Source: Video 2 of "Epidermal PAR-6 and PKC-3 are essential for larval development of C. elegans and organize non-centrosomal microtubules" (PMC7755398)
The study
The authors use auxin-inducible degradation to remove the cortical polarity proteins PAR-6, PKC-3 or PAR-3 from chosen tissues of C. elegans larvae, and examine growth, molting, cell divisions, junctions and the cytoskeleton.

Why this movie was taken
To follow growing microtubules in the epidermis, which consists of rows of seam cells embedded in the syncytial cell hyp7. EBP-2::GFP (grey) marks growing microtubule plus ends, seen as moving comets. Both panels are labelled Pwrt-2::tir-1::bfp (epidermal); par-6::aid::gfp. Left: no auxin (control). Right: with auxin, to degrade PAR-6 in the epidermis; for the matching figure, 1 mM for 1 h from 23 h of development (L2). Larvae are paralysed; spinning disk confocal, one frame per second over 60 s according to the figure legend. A freeze frame circles comets as a counting example; the final frames are a time projection, whose colours are not explained (probably time). Scale bar 10 µm.

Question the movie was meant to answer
Does removing PAR-6 from the epidermis affect microtubule growth there, and if so how?

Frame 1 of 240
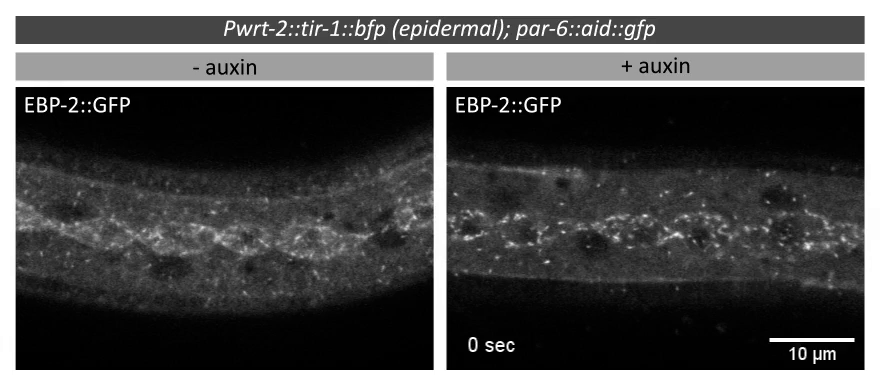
The larval epidermis is a thin sheet in which a row of seam cells runs along the body, flanked and joined by junctions to the syncytium hyp7. Its microtubules add tubulin at their plus ends, where EBP-2 binds only while growth continues, so each EBP-2::GFP spot reports a growing end rather than a whole microtubule. In many epithelia microtubules are organised from non-centrosomal sites at the cortex or junctions, and PAR-6, which works with PKC-3 at the apical cortex and junctions, could help position or sustain them. Auxin lets epidermal TIR-1 target PAR-6 for degradation, so the movie tests whether that support is needed.

The treated larva has presumably already lost much of its PAR-6 at 0 s. Its plus ends concentrate along the seam as bright, discrete spots, some lined up along cell edges, while hyp7 holds only scattered spots around dark ovals that are probably nuclei. In the control, hyp7 carries many small, dim spots on both sides, and the seam shows a more continuous mesh. PAR-6 is GFP-tagged too, so some of the control's seam and junction signal may be PAR-6 itself. Whether these ends are growing, and how fast, needs the following frames.

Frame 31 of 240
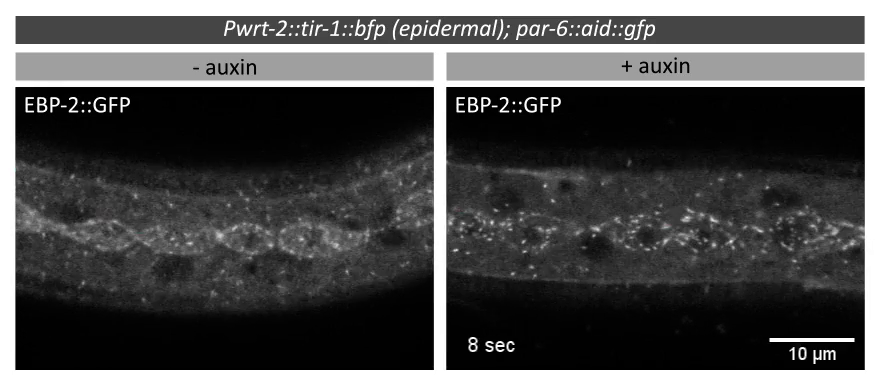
Microtubules are growing in both larvae: the EBP-2 spots advance from second to second while the dark nuclei stay put, so growing ends are moving rather than the tissue shifting. In hyp7 the runs that begin in these seconds move at about 0.23 µm/s in the control and 0.21 µm/s in the treated larva, close to the 0.26 µm/s reported for adult hyp7 [PMC7043892]. Losing PAR-6 has therefore neither stopped nor clearly slowed growth.

Growth across the body is also directional. Of these runs, 18 of 22 transverse ones in the control and 8 of 10 in the treated larva head toward the seam, so their minus ends probably lie farther out, nearer the muscle strips. In the embryonic epidermis, microtubules likewise grow from the hemidesmosomes over muscle toward the seam junctions [PMC6514414].

Treated hyp7 has fewer moving ends, roughly 20 against 30 in similar areas. In treated seam cells, spots encircle the nuclei at 3 s, then scatter by 8 s, suggesting growth through the space between nucleus and cell edge. The control seam resolves into persistent rounded outlines, which fits junctional PAR-6::GFP beneath the comets.

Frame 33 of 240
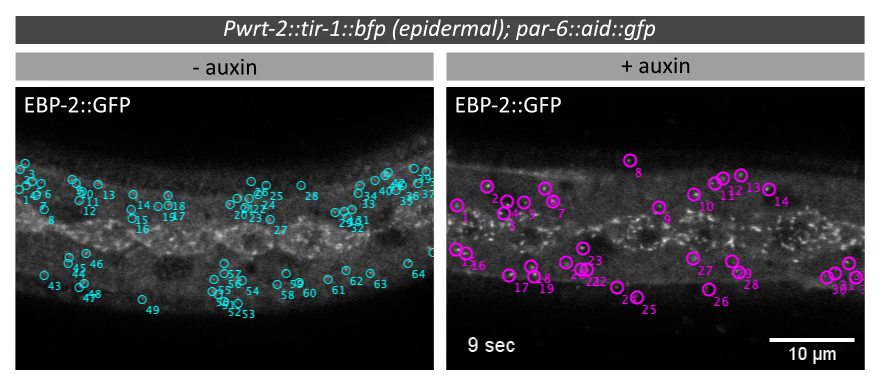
Hyp7 holds fewer growing microtubule ends when epidermal PAR-6 is targeted for degradation. In this frozen moment, the authors' numbering of EBP-2 comets in hyp7 reaches about 64 in the control but only the low thirties in the treated larva, over a similar length of body. This puts a number on the sparser hyp7 seen earlier. The seam is left out of the count, and treated seam cells still carry dense comets around their nuclei, so the shortage appears to lie mainly in hyp7.

Comet number is not growth speed: the remaining ends may grow normally while fewer microtubules are started, anchored or rescued after shrinking. In other work on this epidermis, NOCA-1 with γ-tubulin, and PTRN-1, support non-centrosomal microtubules; PAR-6 may help position such sites in hyp7, but this movie does not show them. One larva per condition at one instant also leaves focal depth and individual variation as contributors.

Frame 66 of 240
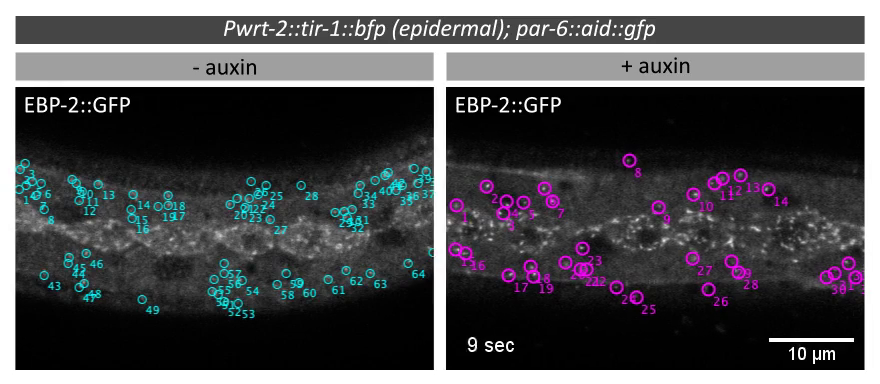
The microtubules show no new behaviour here: both larvae are held at the same 9 s instant, so the stillness is the frozen count and does not mean growth has stalled.

The circles are unevenly shared. On one side of the seam they number about 42 in the control but 14 in the treated larva; on the other, about 23 against 19. Spots that can be followed moving through this instant tell a more even story: in hyp7 between the seam and the body margins, the control has about 19 and 18 on its two sides, the treated larva about 12 and 11. The shortage of moving ends is therefore similar on both sides, as expected if PAR-6 supports microtubule-forming or anchoring sites throughout the syncytium. The lopsided circles probably reflect body tilt, focal depth, or how much hyp7 beyond the margins is in view. Telling fewer growth starts from shorter-lived growth needs the comets followed once the movie resumes.

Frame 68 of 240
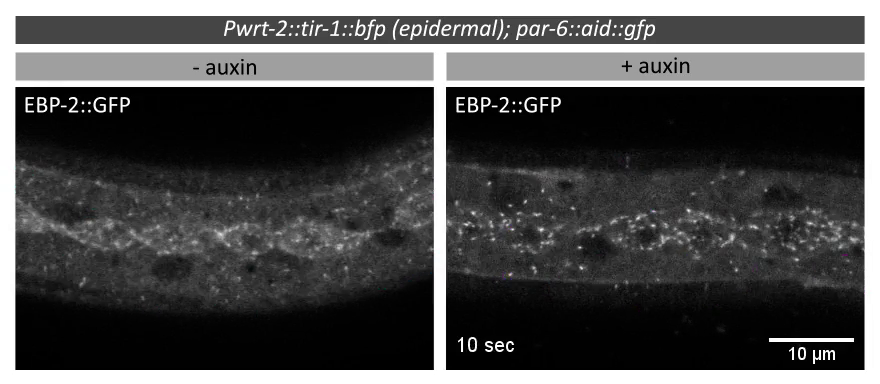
Plus ends in the treated hyp7 keep growing as the movie resumes. Between 9 and 10 s the EBP-2 spots that can be followed advance by a median of about a quarter of a micrometre in both larvae, so this second gives no sign that losing PAR-6 slows growth. One matched treated comet shifts outward, away from the seam, while others barely move or shift differently, so a single step shows no shared growth direction in the treated hyp7.

A spot appears in hyp7 beside the seam where none was circled, perhaps a new start or rescue, or an end entering the focal plane. Starts therefore may still occur in the treated hyp7, and their frequency remains the question. The row of spots along the seam-cell edge looks unchanged, but comets moving this little would leave it looking much the same, so the row could be growing ends or residual junctional PAR-6. Control hyp7 still carries many small, scattered ends on both sides of the seam.

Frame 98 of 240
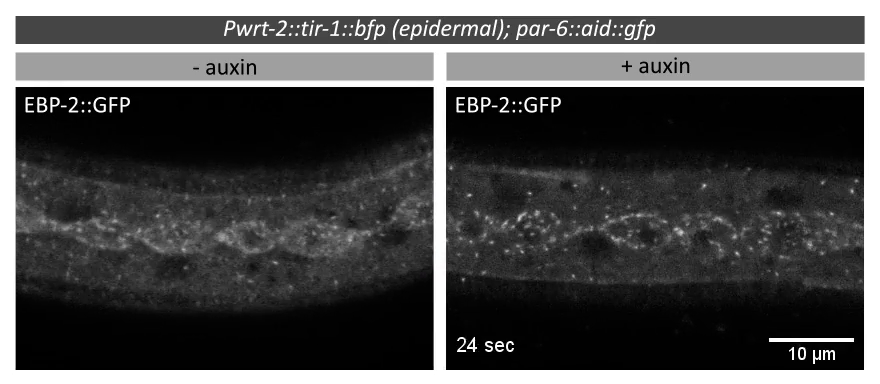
Microtubule growth in treated hyp7 holds at a modest level through 24 s, on both sides of the seam. Moving ends between the seam and the margins rise from just over 20 around 10 s to about 30 around 18 s, then settle near 26. The control keeps 33 to 41 until about 18 s, then falls to near 20 as its comets become hard to detect. The shortage is thus clear up to about 18 s; after that the larvae no longer differ clearly, and I would not read the control's fall as biology, since focus probably contributes.

Growth keeps its direction: most transverse runs starting after 9 s head toward the seam, in the control (27 of 30) and in the treated larva (15 of 20).

The treated seam cells keep a dense, fast-changing set of ends, which scatter and by 23–24 s trace an oval around one nucleus. Spots along the seam-cell edges shift while the edge itself remains traced, which favours repeated growth along the periphery over residual PAR-6 as their main source. Control seam outlines keep a much stronger steady signal, as junctional PAR-6::GFP would predict.

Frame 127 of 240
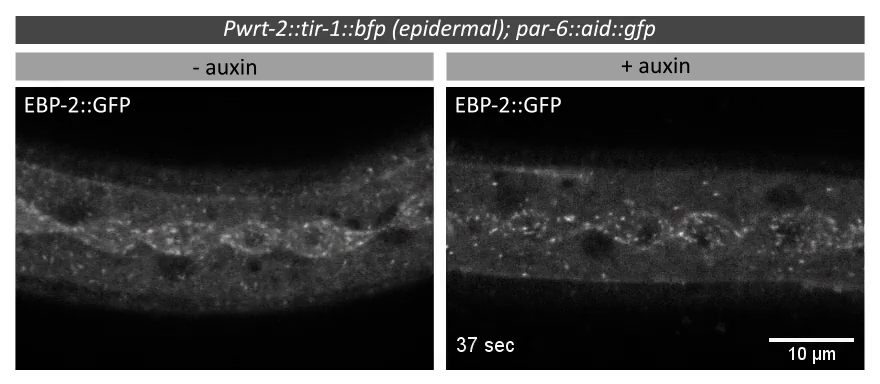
Plus ends in the treated hyp7 keep turning over without building up: about 25 moving ends are present at once until around 33 s. Runs that can be followed typically last 6 s, a tenth of them over 12 s, much as in the control (7 s), so growth in the treated hyp7 is not obviously cut short. Among runs starting after 24 s, speed also stays close, near 0.20 against 0.23 µm/s. Control hyp7 shows only 20 to 30 moving ends here, so any remaining shortage is no longer clear; its many faint ends are easily missed.

The treated seam cells stay rich in growing ends. One cell's ring of comets around its nucleus breaks up by 28 s and gives way by 35 s to a few short, roughly parallel streaks, while a neighbour keeps its edge traced by changing spots. That supports comets, more than residual PAR-6, as the source of the outline. In the control the seam outlines hold their place as comets change, as expected of junctional PAR-6::GFP.

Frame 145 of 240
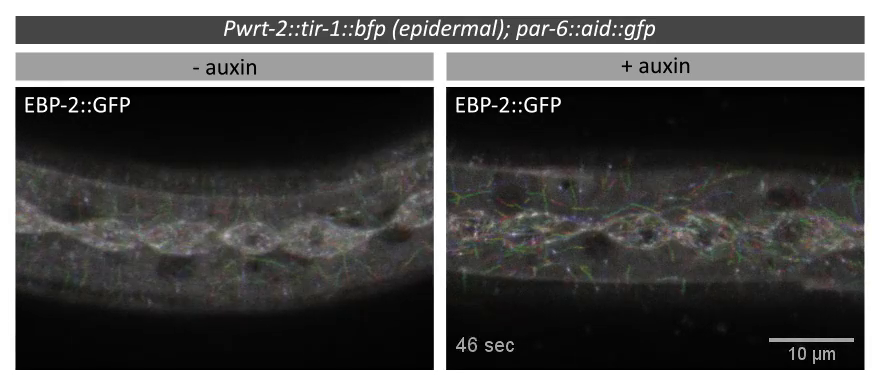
Growth runs in the treated hyp7 are about as long as in the control, so early termination does not explain a shortage of growing ends well. Over the clear part of the movie, up to 37 s, the median run covers about 1.2 µm in the treated larva and 1.5 µm in the control, at the same speed, about 0.21 to 0.22 µm/s. Runs also start only slightly less often among those that can be followed, about 6.7 against 7.4 per 100 µm² in 10 s; the control's faint comets are easily missed, so the true gap could be larger. A lower start rate is therefore the better guess, not a measured result.

Comets keep moving from 37 to about 40 s. The movie then fades into the time projection, so the lines emerging by 46 s are paths accumulated from moving EBP-2 spots, not newly built microtubules. Several treated paths curve obliquely across hyp7, run along the seam, or bend around seam nuclei. Control paths are still faint in the blend, many roughly perpendicular to the seam. In other work, hyp7 microtubules form circumferential arrays over the muscles but are disordered in the lateral epidermis outside molting [PMC7043892].

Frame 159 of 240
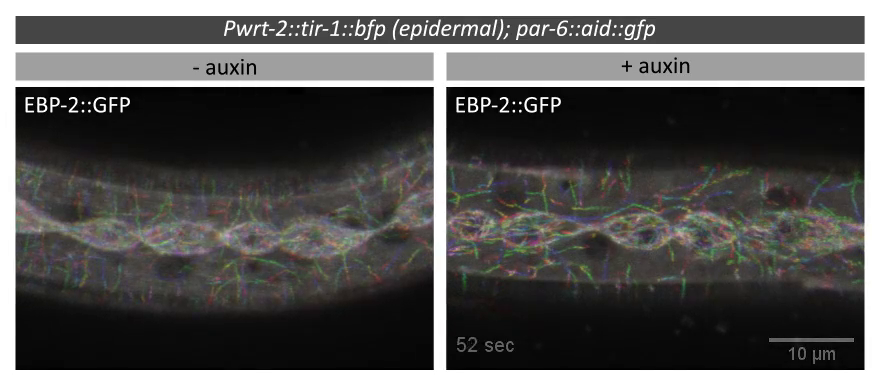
Growing microtubules in control hyp7 follow an ordered layout: as the projection strengthens, many EBP-2 paths run roughly parallel to one another and across the body on both sides of the seam, with some curving away from it. Treated paths are more often oblique or along the seam, though transverse ones persist, especially near the body margin. The runs followed up to 37 s agree: 67 of 125 in the control were closer to transverse than to lengthwise, against 36 of 100 in the treated larva. PAR-6 loss may therefore loosen alignment without abolishing it, perhaps through fewer anchored cortical sites. Lateral hyp7 microtubules are circumferential at the L4 molt but disordered in young adults [PMC7043892], so a difference in molt-cycle stage could produce the same picture, and body tilt could contribute.

Paths in both larvae extend for micrometres, in keeping with the similar run lengths. Treated seam cells keep dense paths wrapping around their nuclei and along their edges, so growth there remains abundant.

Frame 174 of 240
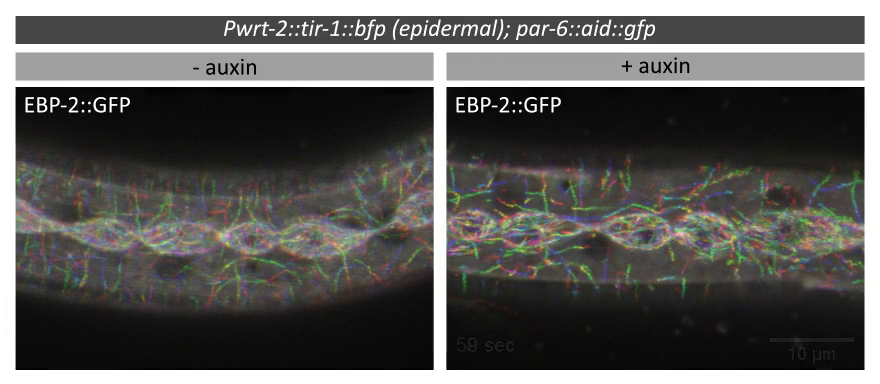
The microtubules show no new behaviour here: the projection only strengthens as the clock fades out near 59 s, so what has become readable is the accumulated record of growth. Its code follows time: the comets seen earlier carry successive codes in the order they passed, so a path whose code changes smoothly over a few micrometres is one growth run, and its order gives the direction.

In control hyp7 the record is a close-set, largely transverse array on both sides of the seam. Of the transverse runs followed up to 37 s, 59 of 67 grew toward the seam; in the treated larva it was 27 of 36. Growth toward the seam therefore largely survives PAR-6 depletion. It suggests that many microtubules start or are anchored away from the seam, as at the muscle hemidesmosomes of the embryo [PMC6514414], while larval NOCA-1 and γ-tubulin sit both in hyp7 puncta and along the seam junctions [PMC4608005]. PAR-6 may help keep some of these sites, though none is labelled here. Seam paths remain dense around the nuclei in both larvae, too crowded to separate.

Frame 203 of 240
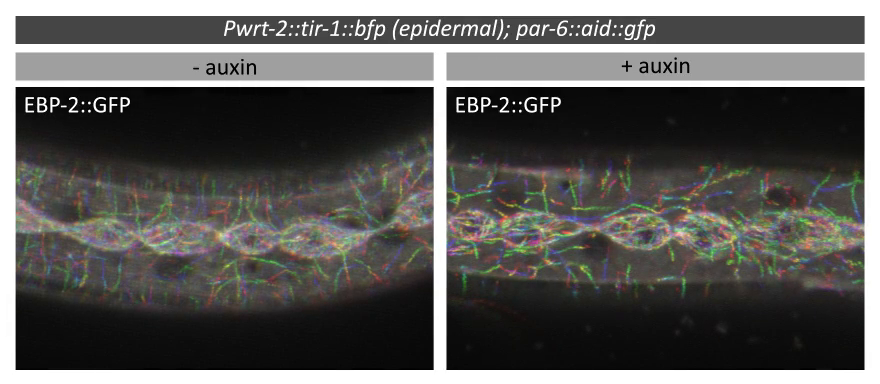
The microtubules show no further behaviour: the completed projection is held still, so every path belongs to the minute already recorded, and the unchanged picture says nothing about growth stopping.

The held record cannot by itself prove a lasting shortage. Treated hyp7 has stretches without paths even after a minute of accumulation, but so does the control, and dim control comets leave paths too faint to show as clearly. The case for fewer growing ends therefore rests on the 9 s count and on comets followed up to about 18 s, when the control holds roughly half as many again as the treated larva or more. Fewer growth starts, perhaps from lost cortical microtubule-forming or anchoring sites, remains a guess, because comets leaving the focal plane also end a path.

Seam cells in the treated larva keep dense paths around their nuclei, so PAR-6 loss has not removed growth throughout the epidermis. The comparison rests on one larva per condition.

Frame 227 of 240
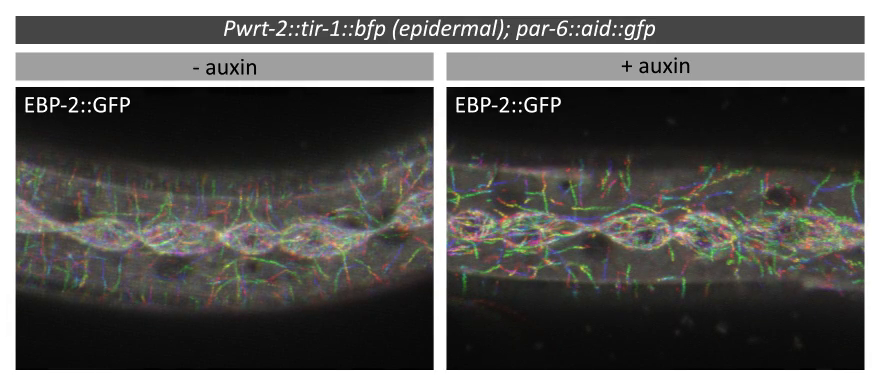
The microtubules show nothing new: the same projection is held to the end, so no growth is being added or lost on screen, and the stillness is not a stall.

Taken as a whole, the record suggests that epidermal PAR-6 helps maintain the number, and perhaps the transverse alignment, of growing microtubule ends in hyp7 but is not needed for growth itself. Treated ends still advance at about 0.21 µm/s, the control's pace, in runs of similar length, including one path that follows the outer contour of a seam cell across a narrow gap and so probably lies in hyp7. Seam cells remain densely filled. Losing cortical sites that start or anchor microtubules is my best guess. In other work, larvae lacking NOCA-1 have fewer EB1 comets in the epidermis but also about 20% slower growth [PMC4608005]; only the lower number is seen here.

Transverse paths persist near the treated body margin, and one larva per condition cannot separate PAR-6 loss from stage or tilt. Comets tracked in several stage-matched larvae would settle start rate and alignment.

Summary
The larval epidermis is a row of seam cells embedded in the syncytium hyp7. EBP-2 binds microtubule plus ends while they grow, so each moving spot is a growing end. From 0 s, control hyp7 carries many faint ends on both sides of the seam, while hyp7 treated with auxin to degrade PAR-6 carries fewer. At 9 s the authors' hyp7 circles number about 65 in the control and 33 in the treated larva. Between the seam and the margins, moving ends number about 33–41 against 20–25 around 9–15 s; after about 20 s the control's comets become harder to detect and the difference is no longer clear. Growth itself is alike: about 0.22 and 0.21 µm/s, in runs of about 1.5 and 1.2 µm. Most transverse runs head toward the seam in both larvae. Treated seam cells stay rich in growing ends, which form passing rings around nuclei and trace cell edges; steady control outlines probably include junctional PAR-6::GFP. From about 40 s the fading-in, time-coded projection shows a largely transverse layout in control hyp7 and more oblique or lengthwise paths in treated hyp7. PAR-6 probably supports cortical sites that start or anchor microtubules, though none is labelled.

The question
Yes, in this pair: epidermal PAR-6 degradation goes with roughly half as many circled growing ends in hyp7, while the speed and length of growth runs hardly change. The 9 s count (frames 33–66) and the comets followed through frames 1–85 show this best. Whether the shortage lasts is less certain, because the control dims later and its projection paths (frames 159–227) are faint. Transverse alignment is also weaker in the treated larva (36 of 100 runs against 67 of 125). The answer is partial. Fewer growth starts are the best guess, but the runs that could be followed start only about a tenth less often. The movie shows one larva per condition, and body tilt, focus and molt-cycle stage may differ. PAR-6 loss is supported only indirectly, by a weaker steady signal along the treated seam outlines.

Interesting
1. Seam cells keep dense growing ends while hyp7 thins, although wrt-2 is expressed in both seam and hypodermal cells [PMC7282508]. Seam microtubules may arise from PAR-6-independent sites, perhaps around nuclei, or seam PAR-6 may persist. Moderately sure of the pattern, unsure of the cause. Test: measure PAR-6 loss in each cell type without EBP-2::GFP, and image tagged γ-tubulin, NOCA-1 and PTRN-1.

2. Transverse growth in hyp7 is strongly directional: 59 of 67 control runs and 27 of 36 treated runs go toward the seam. The embryonic epidermis grows microtubules the same way, from hemidesmosomes toward the seam junctions [PMC6514414], so larval hyp7 may keep minus ends over the muscles. Confident of the control direction; the slightly weaker treated bias may be chance. Test: mark minus ends and hemidesmosomes together with EBP-2 in several larvae, with and without PAR-6.

3. Individual treated comets look brighter and more distinct. With fewer ends competing, each could bind more EBP-2; lower PAR-6::GFP background, focus or expression could do the same. Low confidence. Test: use red-tagged EBP-2 with non-fluorescent PAR-6::AID, measuring comet intensity and total EBP-2.

